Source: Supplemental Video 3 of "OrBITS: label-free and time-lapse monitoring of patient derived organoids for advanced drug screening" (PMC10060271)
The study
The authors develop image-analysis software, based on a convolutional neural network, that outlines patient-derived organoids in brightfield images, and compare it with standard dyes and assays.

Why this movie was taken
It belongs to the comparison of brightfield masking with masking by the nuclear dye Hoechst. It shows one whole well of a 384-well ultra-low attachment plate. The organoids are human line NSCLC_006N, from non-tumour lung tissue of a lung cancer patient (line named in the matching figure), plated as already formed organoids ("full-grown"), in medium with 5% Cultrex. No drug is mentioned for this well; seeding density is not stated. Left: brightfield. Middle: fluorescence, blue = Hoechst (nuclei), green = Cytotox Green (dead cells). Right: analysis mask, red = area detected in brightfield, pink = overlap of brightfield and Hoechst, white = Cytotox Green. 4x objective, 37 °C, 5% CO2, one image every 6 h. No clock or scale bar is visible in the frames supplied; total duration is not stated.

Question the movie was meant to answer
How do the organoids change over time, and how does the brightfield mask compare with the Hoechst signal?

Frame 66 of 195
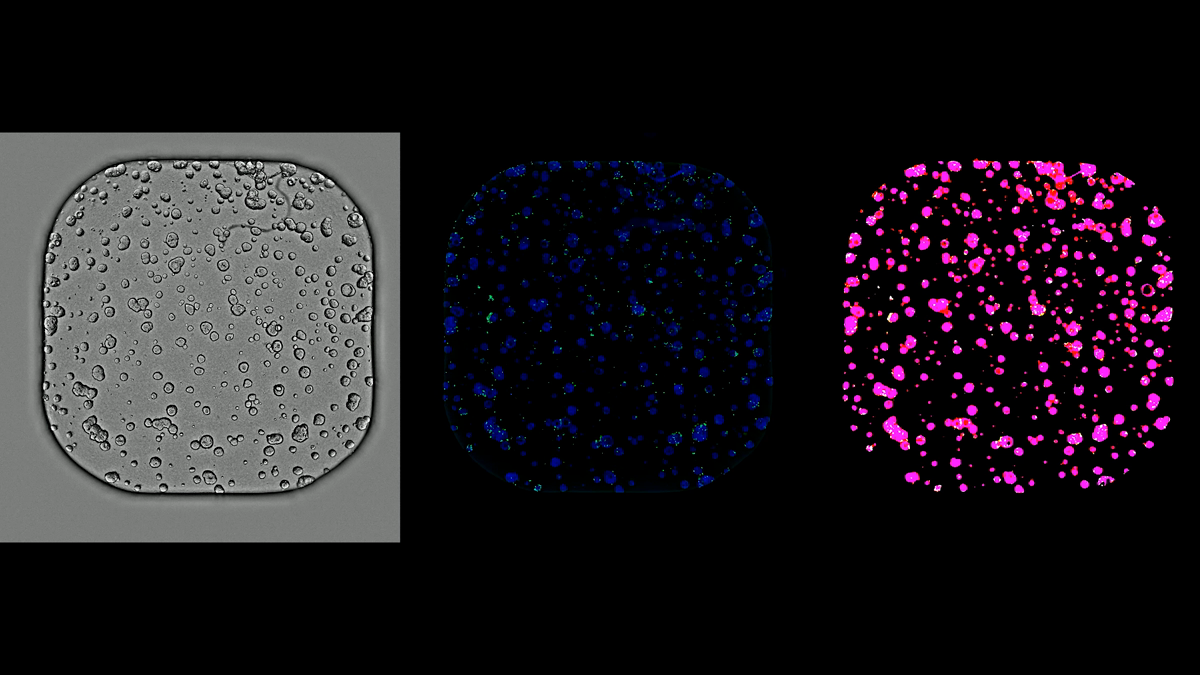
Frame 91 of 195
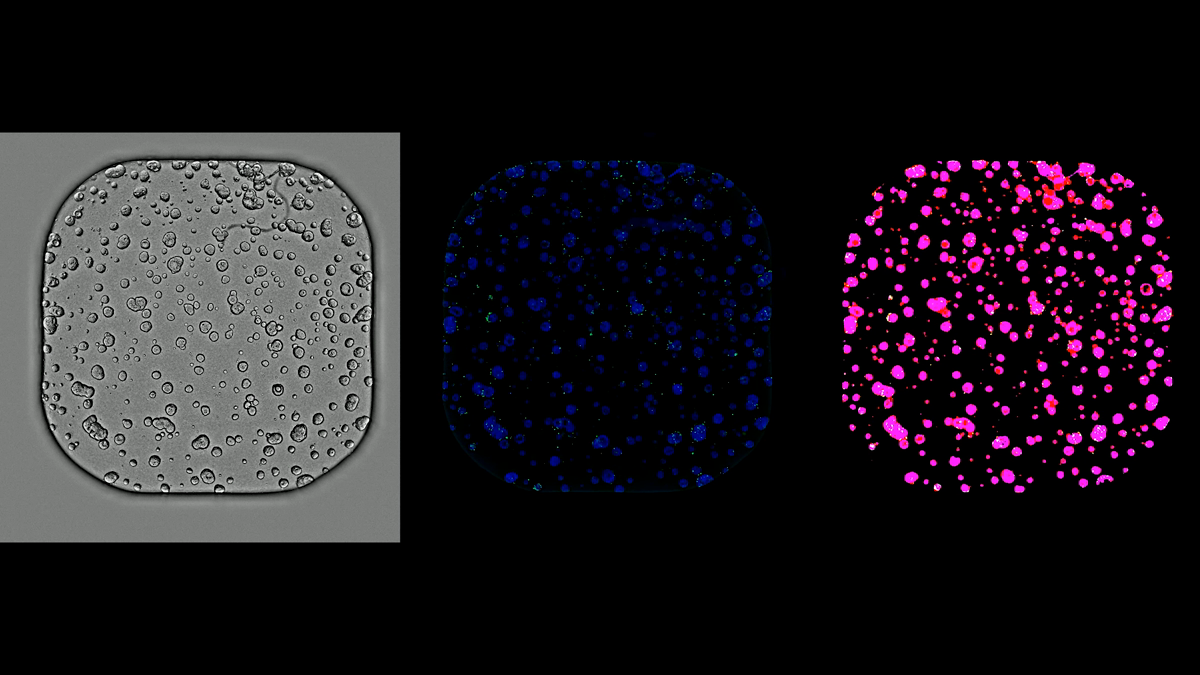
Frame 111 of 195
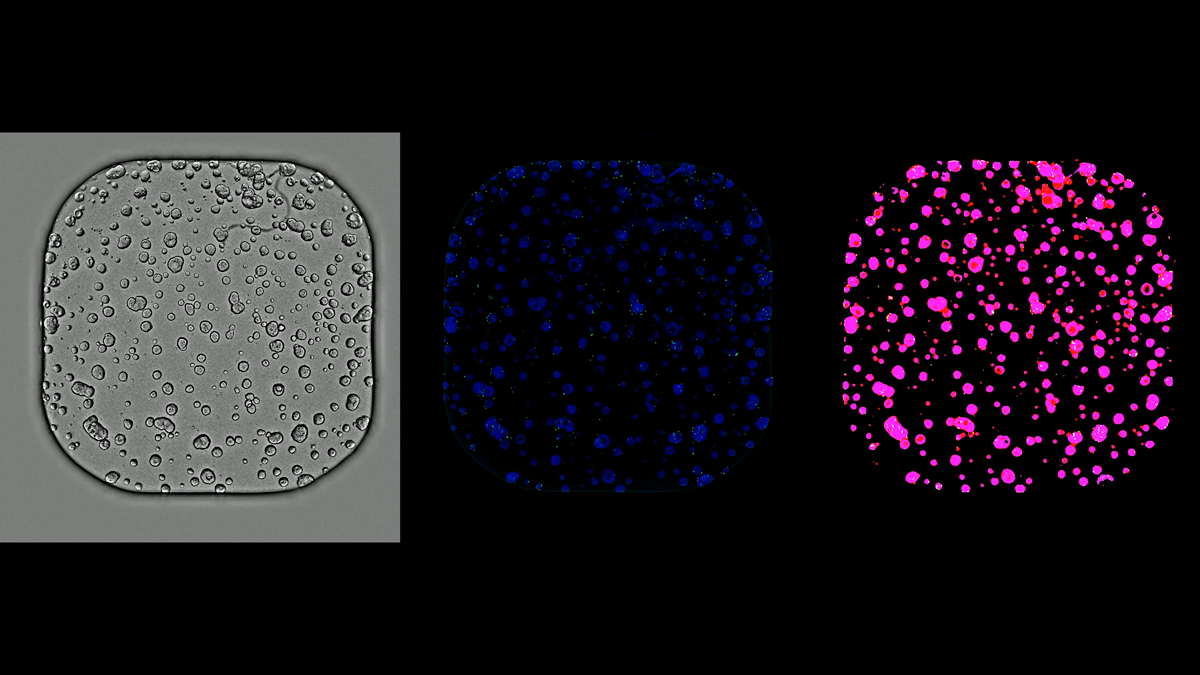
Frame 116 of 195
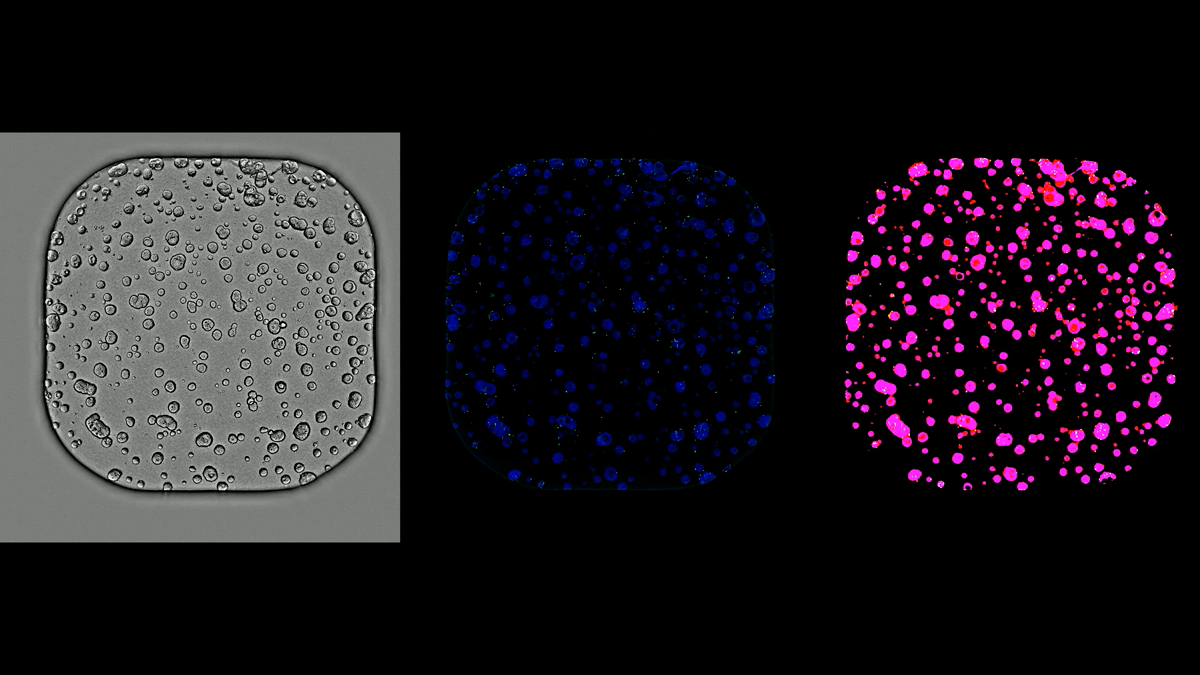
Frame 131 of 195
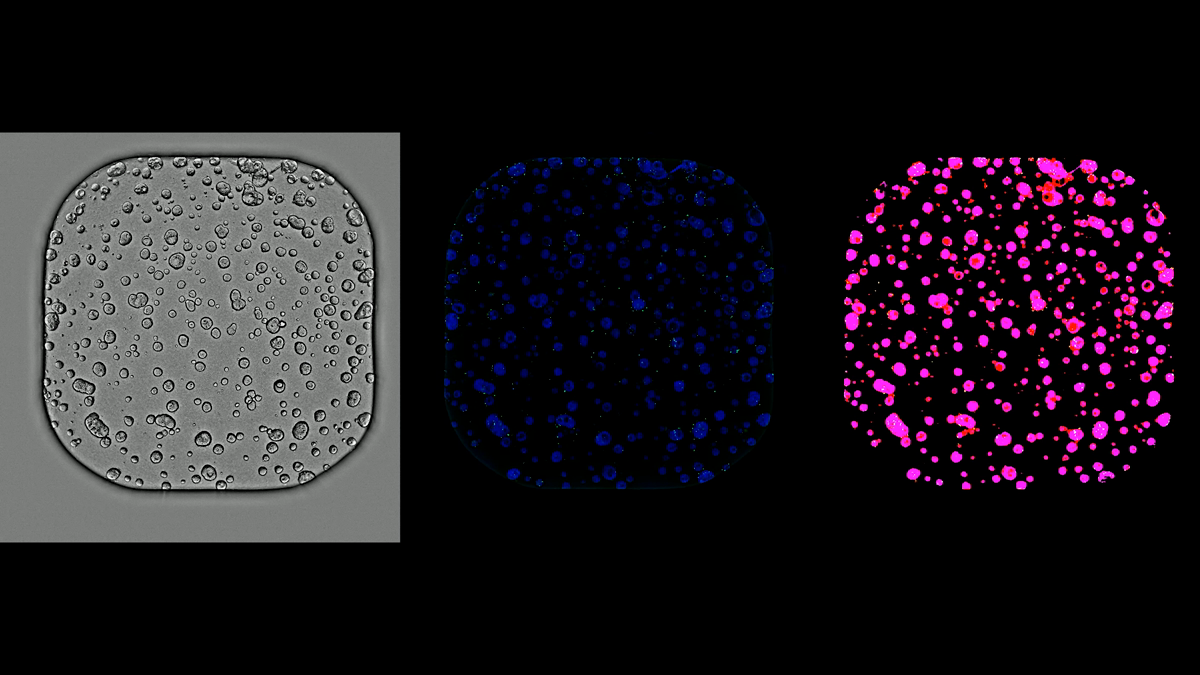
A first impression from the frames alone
Two late fates in one well: hollow organoids keep swelling while filled neighbours stop growing. Frames show Hoechst-poor, often translucent centres developing in a minority of organoids whose outlines enlarge. By the notes' measurements, those ending hollow gain about 27% in area from frame 66 to the end, and those staying filled about 3% (10 and 12 organoids). Neighbours share the same medium and focus, so general bleaching or defocus explains this poorly. Fluid-filled lumens are the likeliest reading. From other work, airway organoids floating with little matrix can turn their apical side outward. It is a guess that hollow organoids are apical-in and trap secreted fluid, while filled ones are apical-out or lack a sealed cavity. Different cell types are another possible cause.

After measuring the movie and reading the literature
Organoids that newly hollow out enlarge more
In one well of normal-lung organoids, those that turned from filled to hollow after day three usually enlarged (12 of 15 by more than 10%), but half of those that stayed filled did too (17 of 34), so this is a tendency and not two separate fates.

What cannot be tested comes first: the movie holds no measure of fluid, polarity, junctions or cell number, and no second well with usable Hoechst. The cause is therefore inferred, and everything below concerns one well.

The movie has 39 true time points, about 228 h. Some organoids stay evenly filled with nuclear dye while others develop a dark centre in a bright ring and become round and clear. Hollow ones rise from about 5% at 78 h to 28% at the end. Clipping and fading do not explain it, and simulated spheres and shells are told apart by the measure, except the smallest shells.

Hollowing goes with enlargement, modestly. In 71 isolated, tracked organoids, growth correlates with final hollowness (-0.31; -0.39 with starting size removed). The clearest count is by change: 12 of 15 that became hollow after frame 66 grew more than 10%, median 29.5%; 17 of 34 that stayed filled did so, median 9.9%. The named right-half organoid went from filled to strongly hollow while enlarging 36%.

Several results go against the original claim. The six already hollow at frame 66 grew only 4.5% at the median, two of six by more than 10%, so being hollow does not mean continued swelling. Eight of 25 filled organoids grew more than 20%. A bootstrap of the difference in medians includes zero, and the link is absent in the first interval. Statistics favour one continuous population. An organoid that enlarges is also easier to see as hollow, a bias that size control reduces but cannot remove.

The best reading is ordinary, staggered lumen opening with fluid expansion. Histology of this line already shows open cysts beside solid spheres, with the basal marker p40 mainly outside. The apical-out guess has no support here; a published reversal needed complete matrix removal, while this medium has 5%.

The paper calls the line cystic and says Hoechst marks only the edge of cysts, shows red-centred organoids in Fig. 1B, and plots only well means. It states that total Hoechst does not increase, so dye cannot count cells. Nearest known work is lumen-dependent size in nasal organoids and staggered hollowing by fluid intake in mouse pancreatic organoids. What remains is a small single-organoid link in one well, with a caution that late area gain in large organoids may partly be lumen: 8 of 31 gave 80% of their net gain, a share that falls to 54% when all 71 are counted.

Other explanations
1. Apical-in hollow against apical-out filled (about 5%). For: reversal occurs when matrix is removed. Against: PMC9089294 says only complete removal is effective and this well has 5% Cultrex; no two-population split. No polarity marker: untested.
2. Different clones or cell composition (about 10%). Untested here.
3. Cavity by central cell death (about 10% as contributor). For: coexists with fluid lumens in mouse pancreatic organoids. Against: starting green does not predict hollowness (partial r 0.05, p=0.70); green falls well-wide. Brief or interior death could be missed.
4. Hoechst supply or bleaching (under 5% as whole cause). SM12 says total dye does not rise with growth, so dye dilutes in any enlarging organoid, but this does not make ring-shaped signal in some and filled signal in same-sized neighbours.
5. Focus or position (under 5%). x, y and wall distance do not predict hollowness (0.04, -0.16, -0.01). Against me: growth itself weakly follows y (0.28, p=0.017), and lower starting core texture goes with less hollow ends (-0.35, p=0.002, higher texture meaning more hollow), so some position or pre-existing structure effect remains.
6. Resolution coupling: larger bodies show a lumen more easily. Partly real (size against core/rim -0.40; small shells read as filled). The coupling survives size control, but an organoid that enlarges also becomes easier to call hollow, and this cannot be fully removed.

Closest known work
Nearest: PMC7349680 (opened), human nasal organoids: lumen fraction measured per organoid, tied to CFTR activity, swelling raises organoid area. Same: airway epithelium in which lumen sets size. Differs: nasal cells, donor or group means. 
PMC11269295 (opened), mouse pancreatic cancer organoids go from solid to hollow asynchronously by fluid intake and/or death. Same: staggered hollowing with swelling. Differs: species, tissue, branched shape.
PMC9089294 (opened): apical-out airway organoids with dense core, no matrix.
PMC10060271 (source, opened): cystic line, rim-only Hoechst.
Left as new: only the per-organoid link, in this line and well, between late hollowing and enlargement.
Listed in searches but not opened: PMC10937908, PMC12807866, PMC8438070, PMC8097322.

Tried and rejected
Two populations: one component preferred or tied. Position, wall and dead-cell predictors of hollowing: none. Hollowness predicting later growth: weak. Integrated Hoechst as cell number: x1.02 hollow, x1.11 filled, dropped because SM12 says total dye does not rise. Change in core/rim against growth over all 105 looser tracks: -0.15, p=0.12. Early-half growth against end hollowness: -0.15, p=0.22; late half -0.30, p=0.011. Upper-pair fit and movie 2 comparison: unusable.

